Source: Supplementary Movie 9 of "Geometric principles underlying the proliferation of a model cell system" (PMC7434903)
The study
The authors grow Bacillus subtilis L-forms (cells without a cell wall, which divide without the FtsZ division machinery) in agarose microfluidic devices, and test how imposed cell shape and the nucleoid (chromosome mass) relate to growth, chromosome segregation and division.

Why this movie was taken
It belongs to the part asking what role the nucleoid plays in L-form division; the authors had earlier proposed that segregating nucleoids might drive it. Strain 4739 (LR2, hbsU-gfp) is filmed under normal growth conditions, with no DNA replication inhibitor. The device has narrow parallel channels (0.8-1.0 µm wide, about 1.6 µm high) that open into gutters carrying fresh medium. Single panel: bright field (grey) merged with HU-GFP (green), which labels chromosomal DNA; GFP brightness was probably raised to show dim signal, as in the related figure. Time-lapses were generally run at 32 °C. The frame interval is not stated for this movie (5 min in several others), and no clock or scale bar is visible in the frames supplied.

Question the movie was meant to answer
How do the shape and division of L-form material in narrow channels relate to where the DNA is?

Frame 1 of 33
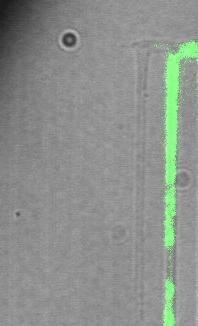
These are Bacillus subtilis L-forms: without a peptidoglycan wall, only a soft membrane encloses the cytoplasm, so the agarose channel sets their shape. In other work, L-forms proliferate without FtsZ because excess membrane synthesis raises the surface-to-volume ratio until the cell deforms, tubulates and splits (PMC4244569). A channel about as wide as a normal rod should hold that ratio high and line the chromosomes up in single file. HU-GFP coats the DNA, so it shows where the nucleoids lie. Replication is not inhibited here, so the movie can ask whether membrane shape and scission follow the DNA or can proceed without it.

At the start, one channel is already occupied by a long column of DNA-containing L-form material, which bends sideways at the channel's end, as only a wall-less cell readily could. The neighbouring channel shows no HU-GFP, but bright field outlines it along its length while nothing is outlined further out, so it may already hold DNA-poor material. In the main column, DNA is nearly continuous near the junction, but deeper in it is interrupted by two slight breaks and then a longer stretch with little HU-GFP. That stretch could be DNA-poor cytoplasm, a thin membrane tube or a space between separate cells; the faint bright-field contrast cannot decide. The boosted GFP probably merges adjacent nucleoids, so unbroken signal need not mean a single chromosome mass or one undivided cell.

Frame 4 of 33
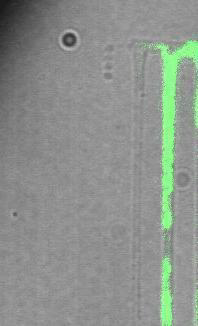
L-form bodies have reached the channel beyond the neighbouring one: by frame 3 a string of about four small, evenly spaced beads lies at its mouth, with no detectable HU-GFP, and it then hardly moves. The beads are already separate when first seen, so where they pinched off is not shown. A little HU-GFP also appears at the mouth of the neighbouring channel, and more of it lies along the side passage, so wall-less material is probably being squeezed around the corner, although glare from boosted GFP could account for the faintest signal there.

The main column is moving along its channel toward the junction, probably pushed by growth of material deeper in. The DNA-poor stretch and the HU-GFP-rich ends flanking it shift together by about half the stretch's length, which sideways jitter of the field cannot explain. Flow of medium could contribute.

The DNA-poor stretch stays about the same length as it travels. The nucleoids on either side are therefore neither separating further nor closing the space, and this interval shows no clear division there. It remains undecided whether continuous cytoplasm, a membrane tube or fluid between two cells fills it. The slight breaks nearer the junction travel with the column and stay partial, so they are more likely gaps between adjacent nucleoids than scissions.

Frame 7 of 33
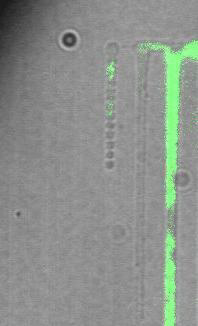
A chain of L-form material is extending into the channel beyond the neighbouring one, and its leading part carries no detectable DNA. The few small beads at that channel's end have become a longer row of evenly spaced beads heading away from the junction, advancing quickly at first and then more slowly. HU-GFP appears only behind them, first as one faint patch and then as two separate patches. Because the GFP is boosted, its absence from the leading beads suggests they hold little or no DNA, so beading here does not seem to need a nucleoid in each unit. Regular beading suggests excess membrane on a narrow tube undergoing a pearling-like instability, though vesicles formed earlier could have been pushed in. Bright field cannot show whether the necks are sealed, so scission is unproven.

The main column keeps sliding toward the junction, its DNA-poor stretch about the same length.

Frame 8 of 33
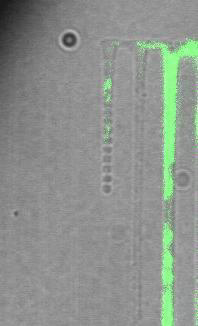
The L-form chain is being pushed deeper into its narrow channel, and in this interval it moves without visibly dividing. The same five DNA-free leading units advance together by more than two unit lengths with almost unchanged spacing, and no bead is added or lost. Growth alone within these units would have spread them apart, so the force probably comes from behind, from expanding L-form material or flow of medium. The rounded body at the channel's mouth is no longer there; it has probably squeezed in behind the chain.

The two HU-GFP-positive regions follow and become longer, the one nearer the beads especially. Their DNA may be spreading as soft cells are drawn into the confined space, although boosted, patchy signal makes chromosome segregation impossible to infer. The beads look squarer, consistent with wall-less units pressed against the agarose and each other.

In the main column, the DNA-poor stretch keeps its length while sliding toward the junction, so no division is evident there either.

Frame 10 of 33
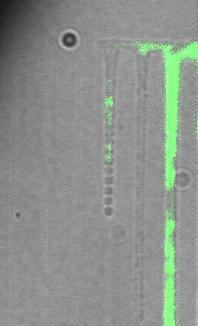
The L-form chain is still being carried deeper into its channel much faster than it grows. The five DNA-free leading units advance by about two more unit lengths with nearly the same spacing, and the brighter HU-GFP patch at the rear travels almost as far. The whole train therefore lengthens only slightly, which points to a push or flow from behind more than growth within it. No bead is added, lost or fused.

HU-GFP still stops just behind the beads, so no detectable DNA has entered them. The signal behind redistributes: the leading patch shortens as the rear one gains a longer faint tail. At this boosted gain that could be flicker, so I would not call it segregation.

Behind the chain the channel holds very little HU-GFP, yet its outline, invisible before the chain entered, stays clear in bright field. DNA-poor L-form material therefore probably fills it and links the chain to the side passage, although medium in a channel now held open cannot be excluded. In the passage, DNA-containing material now reaches toward the chain's channel in a more continuous trail. The main column keeps sliding toward the junction without visible division.

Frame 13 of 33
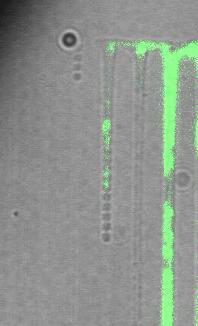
A second row of L-form beads is entering the next channel beyond the first chain, again with no detectable DNA. Two beads appear near that channel's mouth and are soon three, pushed inward in single file at about the same size and spacing as the first chain. This repetition suggests that bead size is set by membrane and channel geometry, with no nucleoid needed in each unit. The beads are already distinct when first seen, so the movie does not show whether they form at the mouth or arrive as ready-made vesicles.

HU-GFP now gathers at the mouth of the first chain's channel, so DNA-containing material is probably following the DNA-free units along the passage. The first chain moves on by more than two unit lengths, still with five DNA-free leaders at unchanged spacing, which again favours a push or flow over growth within them. The main column slides on, its DNA-poor stretch little changed.

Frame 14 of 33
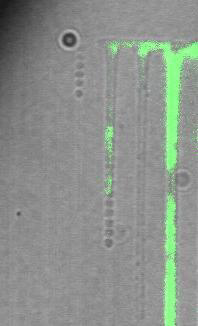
The second row of DNA-free L-form beads is lengthening by addition at its rear. Its leader advances about two unit lengths, and the row grows from three beads to four clear ones and a faint fifth near the mouth. Spacing barely changes, so the new units probably come from the passage behind and not from division between existing beads. Each is already distinct when it appears, so where it was pinched off remains unseen. HU-GFP still ends at the first chain's channel, leaving DNA well behind these units.

The first chain advances only about half a unit, still with five DNA-free leaders at steady spacing. Such different speeds in adjacent channels rule out drift. The longer chain probably meets more wall friction, or the push is being shared with the newly entered channel. Its two HU-GFP regions persist behind the leaders; their patchy changes do not show segregation.

The main column slides on toward the junction, its DNA-poor stretch about the same length.

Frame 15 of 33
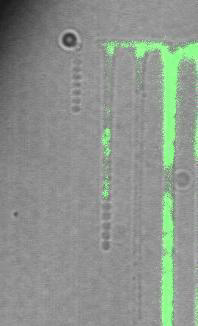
The second row of DNA-free L-form beads keeps growing from its mouth end. It now has about six clear units plus a faint seventh near the mouth, up from four and a faint fifth. The leader advances a little under two unit lengths while the units close up slightly, as expected if newcomers push the row against a leader slowed by wall friction. Growth within the units would have spread them apart. A bead dividing within the row could also add to the count, but no unusually small pair is visible. HU-GFP still stops at the first chain's channel.

The first chain has nearly stalled, its five leaders and two HU-GFP regions moving only about a quarter of a unit. Material is therefore probably taking the easier route into the newly entered channel. The main column creeps toward the junction, its DNA-poor stretch unchanged. HU-GFP along a channel beyond it probably appears because the field shifted sideways, not because DNA has just arrived.

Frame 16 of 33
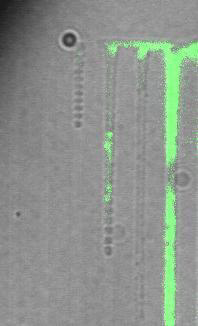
The second row of DNA-free L-form beads is still being fed from its mouth. The leader advances about two unit lengths with little change in spacing, and the row now has roughly eight units plus fainter ones near the mouth, about two more than before. Advance by about as many units as are added fits serial delivery from the passage, not growth or division within the row. The leader has not slowed, so wall friction is not yet limiting this row. A trace of HU-GFP may lie near the mouth, but it is too close to noise to count as DNA arriving.

The first chain, which had nearly stalled, moves on by about half a unit. Its leaders and HU-GFP regions travel together, so it is still being pushed. Faint signal over the rearmost leaders is within the flicker of boosted GFP and does not show DNA entry.

The main column slides toward the junction, its DNA-poor stretch about the same length, without visible scission.

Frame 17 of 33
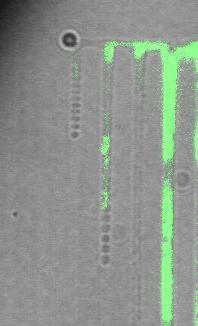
Faint HU-GFP is now following the second row of DNA-free L-form beads into its channel. The trace near the mouth that I had put down to noise has become clearer and moved inward with the row, so it is probably real. It is separated from the bright passage by a stretch with little HU-GFP, which argues against glare. It could be a small amount of DNA or free HU-GFP in cytoplasm. The leading beads still lack signal, repeating the first chain's order, with DNA-free units in front and DNA-containing material behind.

The row advances about one and a third unit lengths, slower than before, while the first chain speeds up to nearly one unit with its five leaders intact. The push is probably being shared between the channels again as the second row lengthens and meets more friction. HU-GFP also reaches slightly further into the first chain's channel mouth, as if more DNA-containing material were entering.

The main column moves slightly toward the junction, its DNA-poor stretch neither closing nor visibly splitting.

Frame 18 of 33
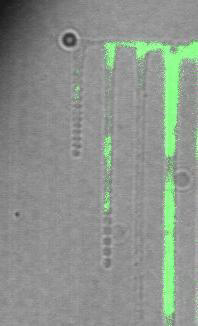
The second row of L-form beads surges inward, and HU-GFP-containing material travels with it. Its leader advances a little over two unit lengths, and the faint trace behind becomes a compact patch moving at least as far. A length of channel with little HU-GFP now separates the patch from the passage, so glare cannot explain it. It probably marks a small DNA-containing cell or fragment, although free HU-GFP remains possible. The beads in front still lack detectable DNA and sit slightly closer together, as expected if they are pushed from behind rather than growing.

The first chain slows again to about a third of a unit, its five leaders intact. The alternation in speed fits a shared push. Because the longer second row speeds up, the friction I invoked for its last slowdown cannot be the whole explanation. HU-GFP also reaches further into the first chain's mouth.

The main column slides toward the junction, carrying a second DNA-poor break into view from deeper in the channel; neither break shows scission.

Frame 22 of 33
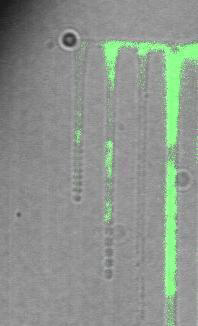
The second row of L-form beads is still being pushed inward, but it is slowing. Its leader advances about six to seven unit lengths, almost half of that at the outset and least at the end. The compact HU-GFP patch behind keeps pace. By the end a faint HU-GFP speckle lies over the leading beads too, where none was detectable before, so they may hold a little DNA or free HU-GFP after all. Their nearly steady spacing again argues against growth within them.

The first chain's leaders move about one unit, still five in number, while the rear of its DNA-containing part moves less than half as far. That part therefore lengthens, which suggests local growth of the DNA-containing cells, or spreading of their DNA, and means that the leaders' advance need not come only from the passage. HU-GFP at the channel's mouth advances farther still, shortening the DNA-poor stretch behind the chain. Probably medium escapes past the units, soft material is compressed, or DNA moves through continuous cytoplasm.

The main column keeps sliding outward. Its faint notch disappears, which weakens any reading of it as a scission. The larger DNA-poor stretch shortens by roughly a third as its rear edge moves nearly twice as far as its front edge. The flanking nucleoids come closer, the opposite of what segregation driving division would give.

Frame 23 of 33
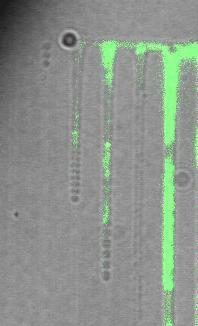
A third row of DNA-free L-form beads has entered the next channel out from the second. Only a faint unit was visible at its mouth before; now there are three clear units in single file, with perhaps a fainter one ahead, and none has detectable HU-GFP. Similar beads in a third channel strengthen the view that they form without a nucleoid in each, though their pinching-off again goes unseen.

As this row enters, the second almost stops and the first moves by no more than half a unit, so material or flow has probably been diverted into the newly entered channel. HU-GFP in the passage thins before the first chain's channel but strengthens faintly between the first and second, so DNA-containing material may be moving on outward, although boosted GFP flickers.

The main column barely moves, and its nearer DNA-poor stretch changes in length by too little to distinguish from noise. No scission is visible.

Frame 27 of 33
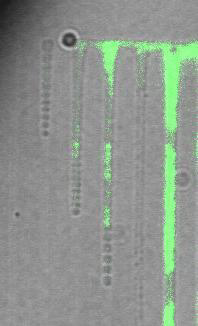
The third row of L-form beads is now being fed quickly from its mouth, still without clear HU-GFP. Its leader advances eight to nine unit lengths, slowly at first, then fastest mid-interval, then slowing. Several distinct beads and fainter ones now trail back to a larger rounded body at the mouth. That body also lacks clear HU-GFP at this boosted gain, so it could be DNA-poor material about to squeeze in, but no bead is seen pinching from it. The possible faint bead ahead of the row earlier was probably not one, as none precedes the leader now.

The second row moves about two units, nearly all before the third accelerates, then stalls with its HU-GFP patch. This supports a shared push diverted into the newest channel. Its leading beads now carry a weak HU-GFP speckle in frame after frame, so they are DNA-poor and not proven DNA-free. The first chain only creeps, five leaders intact, while HU-GFP extends deeper into its mouth and further along the passage toward the second row.

The main column slides outward with both DNA-poor stretches persisting, each about the same length as before, and no scission is visible.

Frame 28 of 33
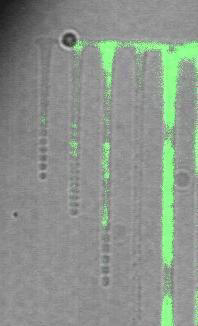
The third row of L-form beads surges inward with faint HU-GFP behind it, repeating the order seen in the other two: DNA-poor units lead and DNA-containing material follows. Its leader advances about five unit lengths, its largest single step, while the front five or six beads keep their spacing. That again points to a push or flow rather than growth or division between them.

The HU-GFP patch lies just behind these beads, where a moment ago the trailing material showed no clear signal. DNA, or free HU-GFP, may have been below detection, or may have been carried in quickly. The rounded body at the mouth is gone and probably squeezed in. A smooth, beadless stretch follows the patch, and its outline is clear in bright field although this channel was invisible before the row entered. DNA-poor L-form material therefore probably fills it, although medium in a channel now held open cannot be excluded.

The first and second rows are stalled, which supports the shared push being diverted into this channel. The main column slides outward, both DNA-poor stretches persisting without visible scission.

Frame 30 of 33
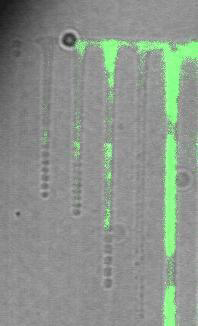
L-form material is probably starting a fourth row: two faint, DNA-free units have appeared at about the expected mouth of the next channel out. If they lead a row, this repeats the order of DNA-free units ahead of any HU-GFP. They are visible only at the end of this interval and were already distinct, so neither their pinching-off nor their source is seen.

The third row slows sharply from its surge to about one unit length per frame. Its leader advances about two units with its spacing kept, and the HU-GFP patch nearly keeps pace. A second faint trace now trails the patch, too near the detection limit to call separating DNA. The second row is stalled and the first chain only creeps, while HU-GFP strengthens along the passage between them and gathers at the second row's mouth. DNA-containing material is therefore probably reaching that channel without pushing its leaders.

The main column slides outward, both DNA-poor stretches persisting without visible scission.

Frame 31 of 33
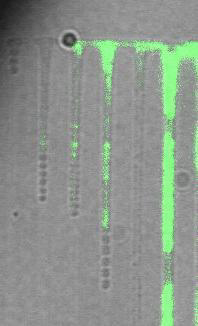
The fourth row now clearly exists: the two faint DNA-free L-form units at the next channel's mouth have become about three in single file. Their leader moves inward by one and a half to two unit lengths, with no detectable HU-GFP. Four channels have now been entered by units without detectable DNA first, which strengthens the case that these small bodies form without a nucleoid in each. They still appear already formed, so channel geometry may simply be sorting ready-made vesicles ahead of bulkier DNA-containing cells.

As this row advances, the third slows further to about half a unit, its spacing kept and its HU-GFP patch still just behind. The second row and first chain barely move. This again fits a shared push diverted into the newest channel. The third row's second faint trace is no longer separate from the patch, but signal so near the detection limit cannot tell merging DNA from flicker.

The main column slides slightly toward the junction, both DNA-poor stretches unchanged in length, with no visible scission.

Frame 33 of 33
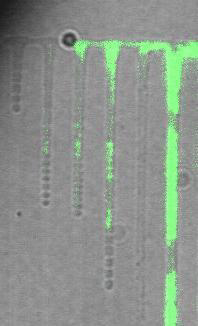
The fourth row of L-form beads is now taking most of the push. Its leader advances roughly four unit lengths, slowly at first and then more than twice as fast, while about four or five beads trail behind it without detectable HU-GFP. The third row moves another half unit and then stalls with its HU-GFP patch, and the second row and first chain stay put. This is the same hand-over seen each time a fresh channel was entered. HU-GFP also extends further into the second row's mouth while its leaders stand still, so DNA-containing material is probably packing in behind. The second row's beads carry a weak HU-GFP speckle, so they are DNA-poor and not proven DNA-free.

The main column slides outward with both DNA-poor stretches still present, neither clearly changing length nor visibly splitting.

Across the movie, small bodies led into four channels without detectable DNA as they arrived, so a full nucleoid is probably not needed to make each one. Their formation was never caught, however, so the movie cannot show whether channel geometry shapes them or merely sorts them.

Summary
Wall-less *B. subtilis* L-forms rely on the channel to shape their soft membranes, and HU-GFP marks their DNA. No clock is shown, so times are frame numbers; at 5 min per frame, an assumption, the movie lasts about 2.7 h.

At frame 1, a DNA-rich column fills one channel and bends into the side passage. Rows of small bodies without clear HU-GFP then enter channels further out: the first by frame 3, the second by 12-13, the third by 22-23 and the fourth by 30-31. Weak HU-GFP patches follow the first three rows. Older rows slow or stall as newer ones advance, so growth or flow behind them probably supplies a shared push. The first row's DNA-containing part also lengthens by roughly 40% between frames 8 and 33, while its five leaders spread far less, so local growth of DNA-containing cells may add to the push.

The main column slides outward throughout. Its original DNA-poor stretch keeps nearly the same length at first, then shortens to less than half by frame 27, mostly between frames 15 and 24. No division is clearly resolved.

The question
The movie answers this partly. Bead-like form does not appear to require a nucleoid in every unit: beads lack detectable HU-GFP as they enter all four channels. Where a patch is visible, DNA-containing material generally follows them. In the main column, nucleoids flanking the DNA-poor stretch come closer together, with no visible scission there (frames 1-33).

Division is not answered. Beads are already distinct when first seen, and bright field cannot show whether their necks are sealed. Faint HU-GFP over the second row's beads from about frame 21, clearest from frame 25, also means that "DNA-free" should read "without reliably detectable DNA"; free HU-GFP could give the same signal.

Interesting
First, bead spacing changes after entry. The first two rows enter at about the same spacing, then the first opens by roughly a fifth while the second closes by about a quarter. At frame 33 the first and fourth rows are widest, the third closer and the second closest. Channel width and compression may reshape soft bodies, so final spacing need not record how they formed. I am fairly sure of the difference, unsure of its cause. Film a membrane dye at the mouths while varying channel width.

Second, the main column's deeper DNA-poor stretch moves outward faster than the nearer one between frames 27 and 33, so the DNA-rich segment between them shortens. The column widens toward the junction, which would slow and shorten material there, but the nearer stretch begins to shrink before it reaches the wider part, so compression, DNA spreading or glare must contribute. I am moderately sure. Track DNA at unsaturated exposure with a membrane marker, varying medium flow.

Third, the channel nearest the column gains HU-GFP only near its mouth, while farther channels fill (frames 2-33). Bright field outlines it along its length from frame 1, whereas the other channels become visible only once a row enters, so it may already hold DNA-poor material. The bypass is clear, its cause a guess. Test with tracer dye and membrane stain.

